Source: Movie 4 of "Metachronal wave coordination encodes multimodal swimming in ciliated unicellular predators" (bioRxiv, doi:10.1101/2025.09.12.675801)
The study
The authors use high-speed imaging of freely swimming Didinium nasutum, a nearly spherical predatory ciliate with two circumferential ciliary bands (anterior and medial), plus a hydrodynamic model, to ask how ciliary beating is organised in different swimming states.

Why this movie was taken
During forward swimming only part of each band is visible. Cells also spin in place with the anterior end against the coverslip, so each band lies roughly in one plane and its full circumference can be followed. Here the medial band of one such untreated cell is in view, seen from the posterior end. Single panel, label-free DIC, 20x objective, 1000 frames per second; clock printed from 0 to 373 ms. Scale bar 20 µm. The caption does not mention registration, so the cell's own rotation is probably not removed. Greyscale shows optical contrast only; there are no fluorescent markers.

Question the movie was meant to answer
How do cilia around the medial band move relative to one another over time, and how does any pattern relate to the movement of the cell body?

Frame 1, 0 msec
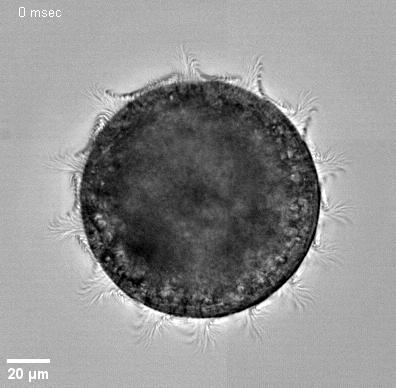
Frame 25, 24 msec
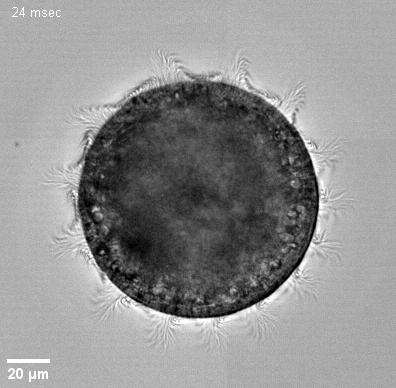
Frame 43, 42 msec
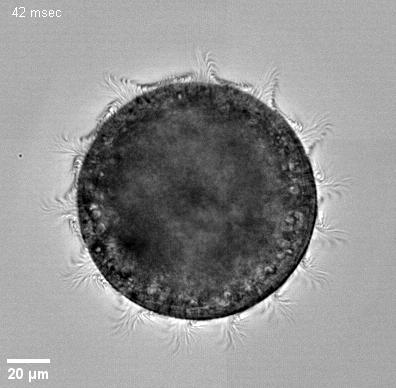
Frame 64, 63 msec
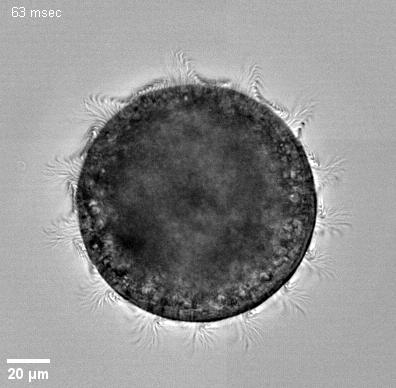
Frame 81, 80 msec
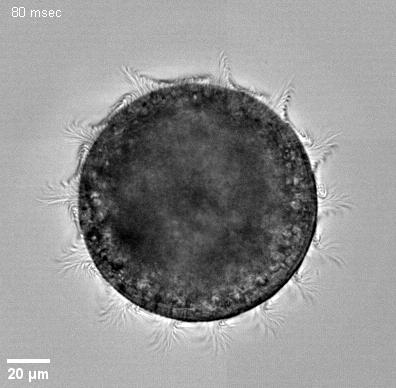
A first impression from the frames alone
One frequency but a roughly twofold range of wavelength, in a pattern that travels with the cell. Seen: 14 crests keep a common rate, while spacing runs from about 19-20° on one flank to nearly 40° on the opposite one. The long-spaced stretch shifts clockwise by about 70° over the movie, close to the 77° turned by subcortical granules. Known: a shared frequency with unequal phase lags is what phase-locked oscillators with non-uniform coupling or spacing would give. Inference: the girdle may have a built-in circumferential polarity (row spacing, ciliary length, coupling or a cortical landmark) rather than being a uniform ring. The background does not lead one to expect this.

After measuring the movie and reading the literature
Uneven ciliary wave turns with the cell
Around the belt of cilia of this one spinning cell the cilia share a beat rate, but the waves are about twice as long on one side as on the other and that lopsidedness is carried round with the cell, as the authors already report for other cells.

Didinium spins with its nose on the glass while a wave of ciliary beating runs round its medial belt. The first reader saw crests widely spaced on one flank and crowded on the other, the pattern turning with the cell. What could not be tested comes first: no movie gives several full turns and no basal bodies are stained, so permanence and cause stay open.

The observation holds in this one cell. It turned 76.9°. In its own frame 12 of 12 sectors beat at 24.9-25.6 Hz; in the laboratory frame they appear at 31-36 Hz. Fourteen waves fit round the belt, and local wavelength runs from about 19° to 36°. The outer-band profile stays at the same cortical position in 4 of 4 later windows (r 0.96-0.99), against a fall to 0.39 if fixed to the room. One inner-band window fits better with a 17.5° shift. Granules turn equally in every sector and the modulation is once per turn, so misplaced centre and tilt are poor explanations.

The full pattern repeats in 1 of 3 other movies opened: Movie 6, chosen by the authors to show it, with 16-17 waves, about 29 Hz and 15-40° wavelengths, stable in their registered frame. Movie 7 has uneven wavelengths but no single frequency. Movie 5 was not measured.

The finding is already in the paper: phase difference varies round the belt, wavelengths are broader on one side, and this is fixed in the cell's frame; 16 cells score 0.84-0.99 for evenness. This cell scores 0.88, an ordinary member.

The proposed cause is only partly supported. Body-anchoring is seen over 0.37 s. Wider row spacing, one suggested cause, came out against: edge striations, read as ciliary rows, number 10-11 per 30° on the short-wavelength flank and 11-16 on the long one, so lag per row, not spacing, changes about twofold. That is one cell. A possible reverse trend, rows denser where waves are longer, is weak: correlations run from -0.65 to -0.22 with radius, one long-wavelength sector has few rows, and Movie 6 shows no relation at the edge and mixed signs elsewhere.

Untested: whether coupling, an intrinsic frequency gradient, ciliary length or one of several stable states of the ring sets the lag. In Volvox models a small frequency bias leaves a locked, slightly distorted wave, so the general physics is known. The authors' remark that a cell can switch to another stable asymmetry after losing coordination argues against a purely fixed polarity; their recurring sites of loss argue for some structure. Several turns spanning such a loss, then basal-body staining of the same cell, would decide.

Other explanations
1. Off-centre unwrapping: about 1%. Granules turn equally in 12 of 12 sectors.
2. Cell tilt: about 3%. Predicts two short flanks (second harmonic); the modulation is first harmonic (harmonics beyond the first not computed for Movie 6).
3. Lab-fixed cause (wall, flow, light): about 2% for Movie 4. r falls to 0.39 at the lab-fixed shift. Less than a quarter turn was recorded.
4. Wider row spacing with constant lag per row: about 5% for Movie 4. It needs about half as many rows on the long flank; counts are equal or higher there. Movie 6 is weaker evidence: edge counts are 9-11.5 per 30° (r = 0.02 with wavelength), but its autocorrelation spacing failed in 3 of 12 sectors and scattered from 2 to 4.5°.
5. Different beat frequency by flank: sector peaks agree within 0.7 Hz in the body frame and the profile does not drift, so unlikely, about 1%. A gradient of INTRINSIC frequency hidden by locking is not excluded.
6. One of several dynamical states of the ring, merely carried round with the cilia: 35-40% as origin; 0.37 s cannot test it.

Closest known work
Nearest: the source preprint 10.1101/2025.09.12.675801 (opened): same phenomenon, species, swimming state and reference frame. What is left: the profile for the Movie 4 cell and the row count in that one cell.
PMC4528573, Volvox metachronal waves (opened, passages): for small frequency bias a coupled chain stays phase-locked and the only effect is slight distortion of the wave. Same general physics; differs in being a colony and a model chain, not a closed ring on one cell.
PMC7017328, Stentor regeneration (opened, passages): metachronal waves on a ciliate membranellar band; the passages read give no cell-fixed wavelength profile.
PMC8187229, multi-ciliated swimmer simulations (opened, passages): wave imposed; uneven placement of cilia gives a helix.
PMC6097603 and PMC10556628 (not opened, search text only): theory of coupled model cilia. The older Didinium work cited by the source was not found in the searches.

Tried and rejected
Lab-frame frequency: misleading (31-36 Hz) because rotation shifts it. Movie 6 wavelength maps in checks: discarded, since I had locked to the third harmonic (frame interval 0.166 ms, not 1 ms); redone at the fundamental in a check. Plain spatial spectra for row spacing: unstable, 1.9-5° with many values at the search limit. Beat-folded profiles: even and odd beats agree (r 0.67-0.95), but spectral spacing at the outer radii (122-129 px) scatters from 1.8 to 3.6° without a clear relation to wavelength. Movie 6 row counts outside the edge: contrast-limited. 'Wider row spacing causes it': came out against in Movie 4. 'Rows denser where waves are longer': not established.

